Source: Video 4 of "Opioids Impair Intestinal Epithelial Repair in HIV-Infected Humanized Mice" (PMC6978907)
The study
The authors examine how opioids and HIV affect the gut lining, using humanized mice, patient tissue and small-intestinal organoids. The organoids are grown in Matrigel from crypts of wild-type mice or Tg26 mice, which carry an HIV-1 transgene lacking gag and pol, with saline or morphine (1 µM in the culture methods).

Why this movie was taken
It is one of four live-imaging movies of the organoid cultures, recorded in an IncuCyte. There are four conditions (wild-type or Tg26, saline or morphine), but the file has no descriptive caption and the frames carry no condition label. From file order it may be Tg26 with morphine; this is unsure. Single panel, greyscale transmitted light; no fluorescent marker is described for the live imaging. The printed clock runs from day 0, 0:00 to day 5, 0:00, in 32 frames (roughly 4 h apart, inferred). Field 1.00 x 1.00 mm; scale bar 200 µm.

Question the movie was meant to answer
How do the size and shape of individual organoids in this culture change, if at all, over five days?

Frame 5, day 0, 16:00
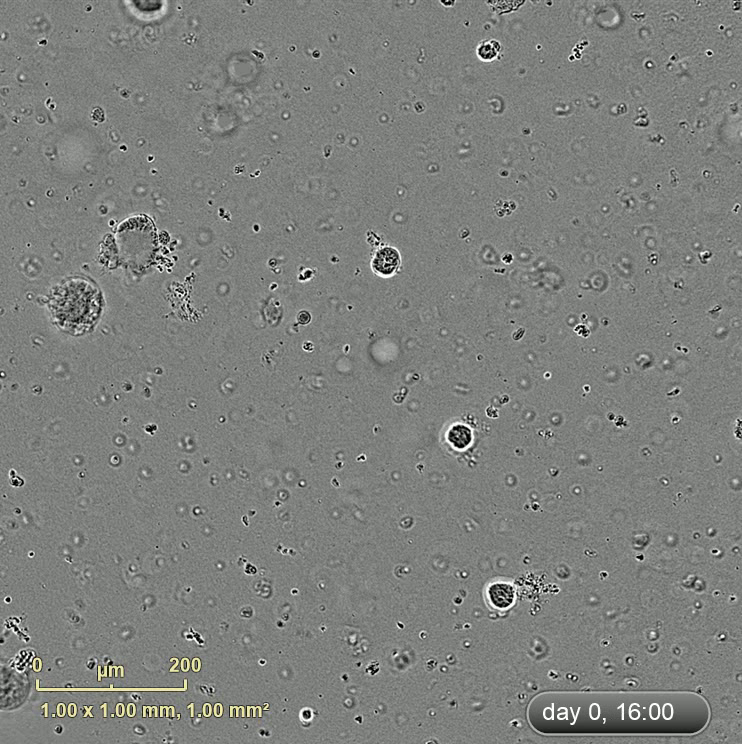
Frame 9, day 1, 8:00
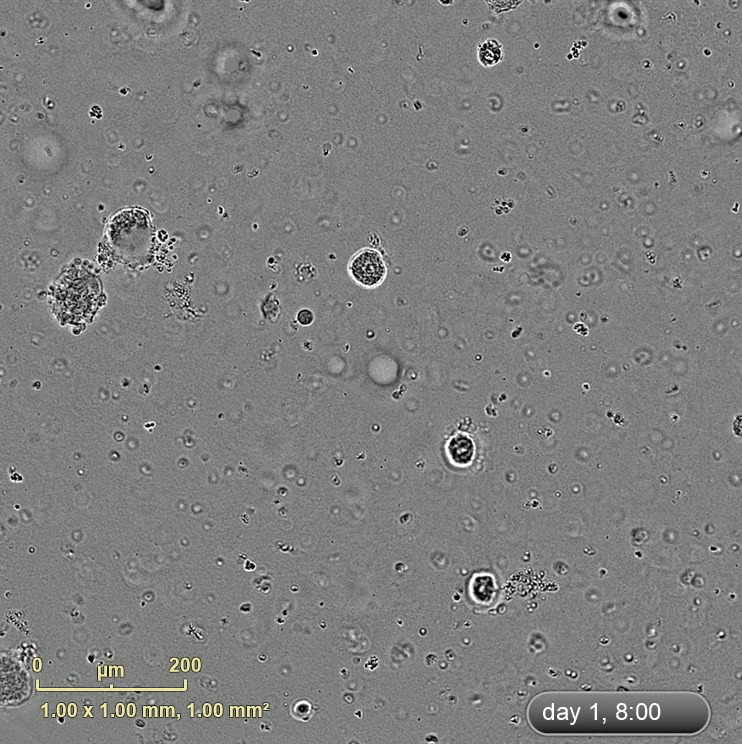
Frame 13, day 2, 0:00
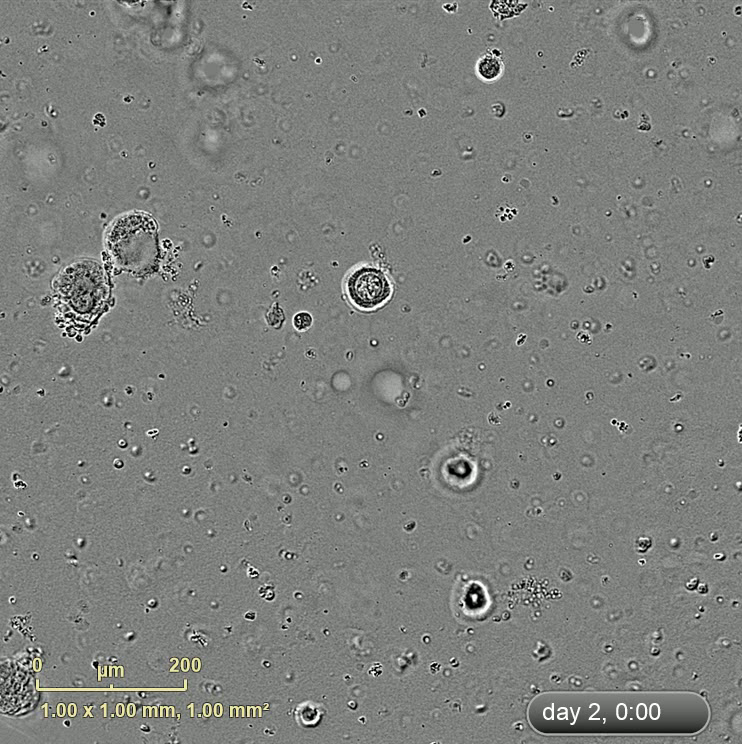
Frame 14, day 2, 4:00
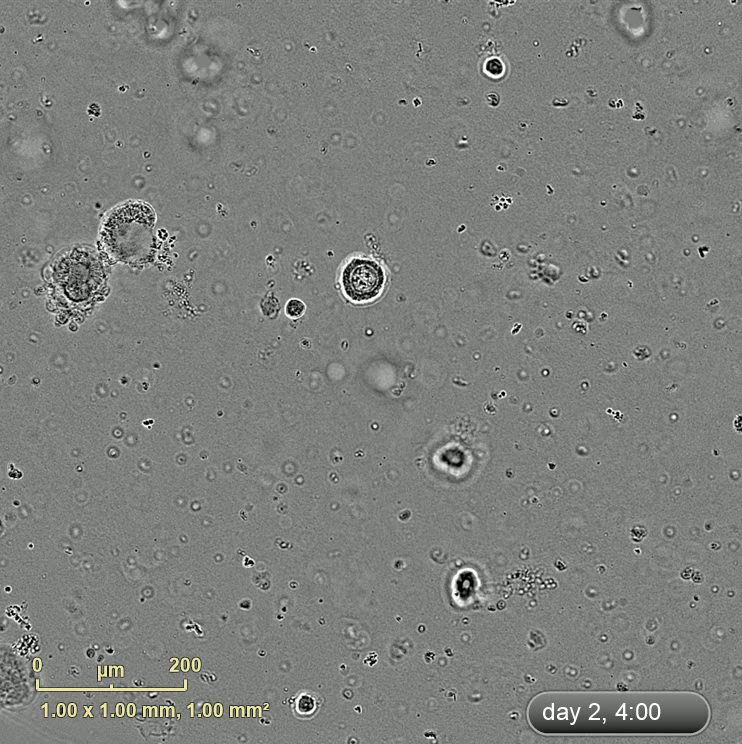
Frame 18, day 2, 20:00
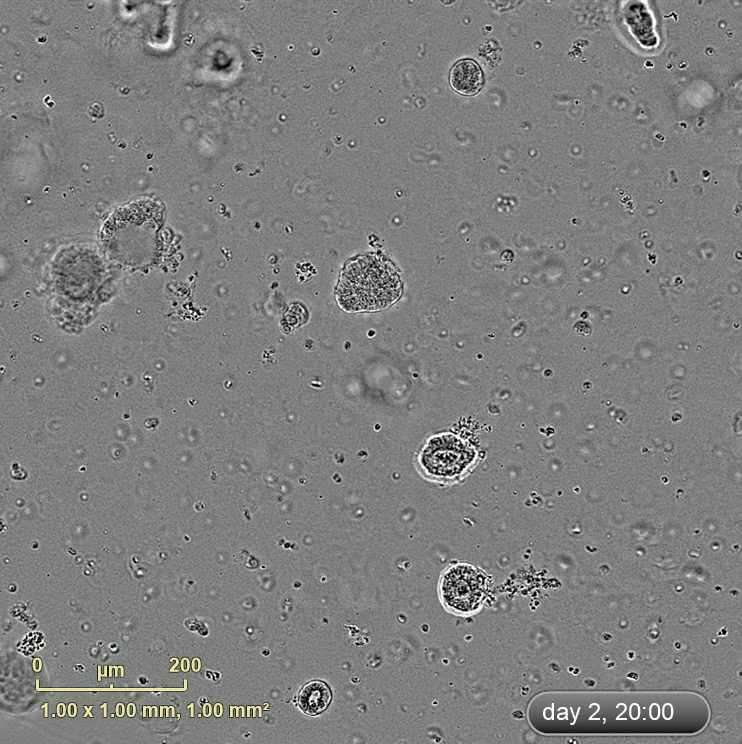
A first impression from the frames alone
Buds form on the side facing away from the debris trail, so earlier travel may set or reveal the budding axis. Seen: before budding, the main sphere moves down and away from granular debris that stays at its upper edge. Both of its buds then emerge on the lower flanks and none on the debris side. The slit-lumen organoid moves down-left from its debris, carries a pointed end on the other side during days 3-4, and forms its blunt knob on the left, roughly its former leading side. Inference: front-rear polarity in the travelling sphere, fresh laminin contact at the front, or inhibition by debris and dead cells at the rear could bias where Paneth/stem domains settle. Only two organoids support this, and a 2D view hides buds along the optical axis. I know of no established link between organoid migration axis and crypt position, but I cannot claim novelty.

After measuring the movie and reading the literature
Gut organoid buds only loosely avoid debris
One gut organoid really moved about 47 µm away from a clump of debris and budded on its far side, but across the organoids that could be scored in four movies only 14 of 21 buds or lobes pointed away from debris, so this is at most a loose tendency of unknown cause.

A small-intestinal organoid begins as a closed ball and later pushes out crypt-like buds. The first reader saw one ball leave granules behind and bud on the far side, saw something like it in a neighbour, and asked whether travel sets the budding axis. These files cannot answer the causal question: they hold single planes, no stem or Paneth marker, and few organoids. Counting only first protrusions, neither travel (p about 0.06) nor debris side (p=0.127) predicts direction significantly.

The picture drifts, so I measured travel against inert specks. The main organoid truly moves 46.5 µm while its radius grows 18 µm, and its granules stay put. Its two buds lie 40 and 80 degrees from travel, with none in plane on the debris side. A random turn of that pair would look this good about 11% of the time.

The second organoid moves 52 µm but starts with debris below as well as above. Its first point faces backward; only its late knob is sideways-forward. It is out of focus. In the same movie one organoid grows its main lobe towards its granules (25 degrees), and another buds 77 degrees from debris after almost no travel.

Across the movies, 11 of 17 protrusions in 8 organoids are in the forward half, and 14 of 21 in 9 organoids are in the half away from debris. The mean lean is weak (cosine 0.34 and 0.31; p=0.02 and 0.01). It survives removing the two organoids that prompted the idea, and for debris is stronger in the other movies (p=0.003). It weakens to p=0.06-0.067 when two organoids whose displacement may be elongation are removed, and to p=0.069 when one angle is read four frames later. I chose and read angles by hand, unblinded. Artificial buds within 30 degrees of travel score 0.93, so a strict rule is excluded.

What is seen is real displacement and a loose, inconsistent lean. Whether it is chance, dead cells blocking a face, or polarity of a moving ball is untested, and travel and debris direction are confounded. Several spheres move the same way, so passive gel slip may contribute.

The paper reports area, villi percentage and Ki-67, and no movement or bud direction in what I could open; Supplementary Figure 9 was unavailable. Organoid migration in Matrigel is published for chicken, and curvature directs mouse crypt position.

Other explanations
1) Attached dead cells occupy or block one face, or free matrix on the other favours budding (about 30%). For: debris-angle lean, 14 of 21, present outside Video 4. Against: D, C, S, P's third bud; first-protrusion p=0.127; only 9 organoids.
2) Front-rear polarity of the travelling ball sets the niche (about 8%). For: W at frame 17, A. Against: B's first point, D; W's angle depends on the frame; no marker. Travel and debris direction are confounded, so these data cannot separate 1 from 2.
3) Reverse causation: an elongating end shifts the centroid, so 'travel' is early budding. Likely for P (10 µm shift, 5 µm radius gain) and T; not for A, which translates while round.
4) Gel slip or stage drift: explains much of the raw motion, not the 47-52 µm of A and B relative to adjacent debris. Five Video 4 spheres share a down/left direction (R=0.85, p=0.019), but adding D removes this (R=0.54, p=0.18), so a passive shared shift remains possible as the source of travel.
5) Projection and selection: optical-axis buds are missed; I chose and hand-read the organoids, unblinded, and buds of one organoid are not independent (whole-pattern rotation in the test allows for this).

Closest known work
PMC6514079 (opened), nearest: chicken embryo intestinal organoids migrate in Matrigel (about 10%, mean 292 µm in 24 h), rotate and fuse. Same: whole organoids move through Matrigel. Differs: species, far faster, includes myofibroblasts; no bud-direction analysis in the parts I read.
PMC9858500 (passages opened): imposed curvature directs crypt position in mouse organoids, with YAP; the authors describe unperturbed crypt distribution as random. Same: what sets bud position. Differs: imposed shape, not travel or debris.
PMC4922642 (abstract only): Paneth-rich regions in crypt fission; not opened.
Nine searches (36 are the eight recorded; eight is the correct count) found no paper joining travel or debris side to bud position. Left as new: only the unproven weak lean.

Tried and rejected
Whole-frame phase correlation gave false jumps; replaced by landmark RANSAC affine (residuals up to 2.5 px in Videos 2 and 3). Texture segmentation merged debris with organoids and lost 'third'; replaced by inscribed circles, which still merge debris for S, Q and U early on. U made no clear bud; the Video 3 X pair is a fusion and was not scored, though a lobe there also formed near its debris. Q was left out of the main travel test for small ambiguous travel; adding it gives 0.32, p=0.014 but only 13 of 20 forward. V's second blob may be a separate sphere, and later T buds in several directions were not scored, which flatters T. My earlier verdict 'not supported' was softened to 'cannot tell' because the added debris test went against it.

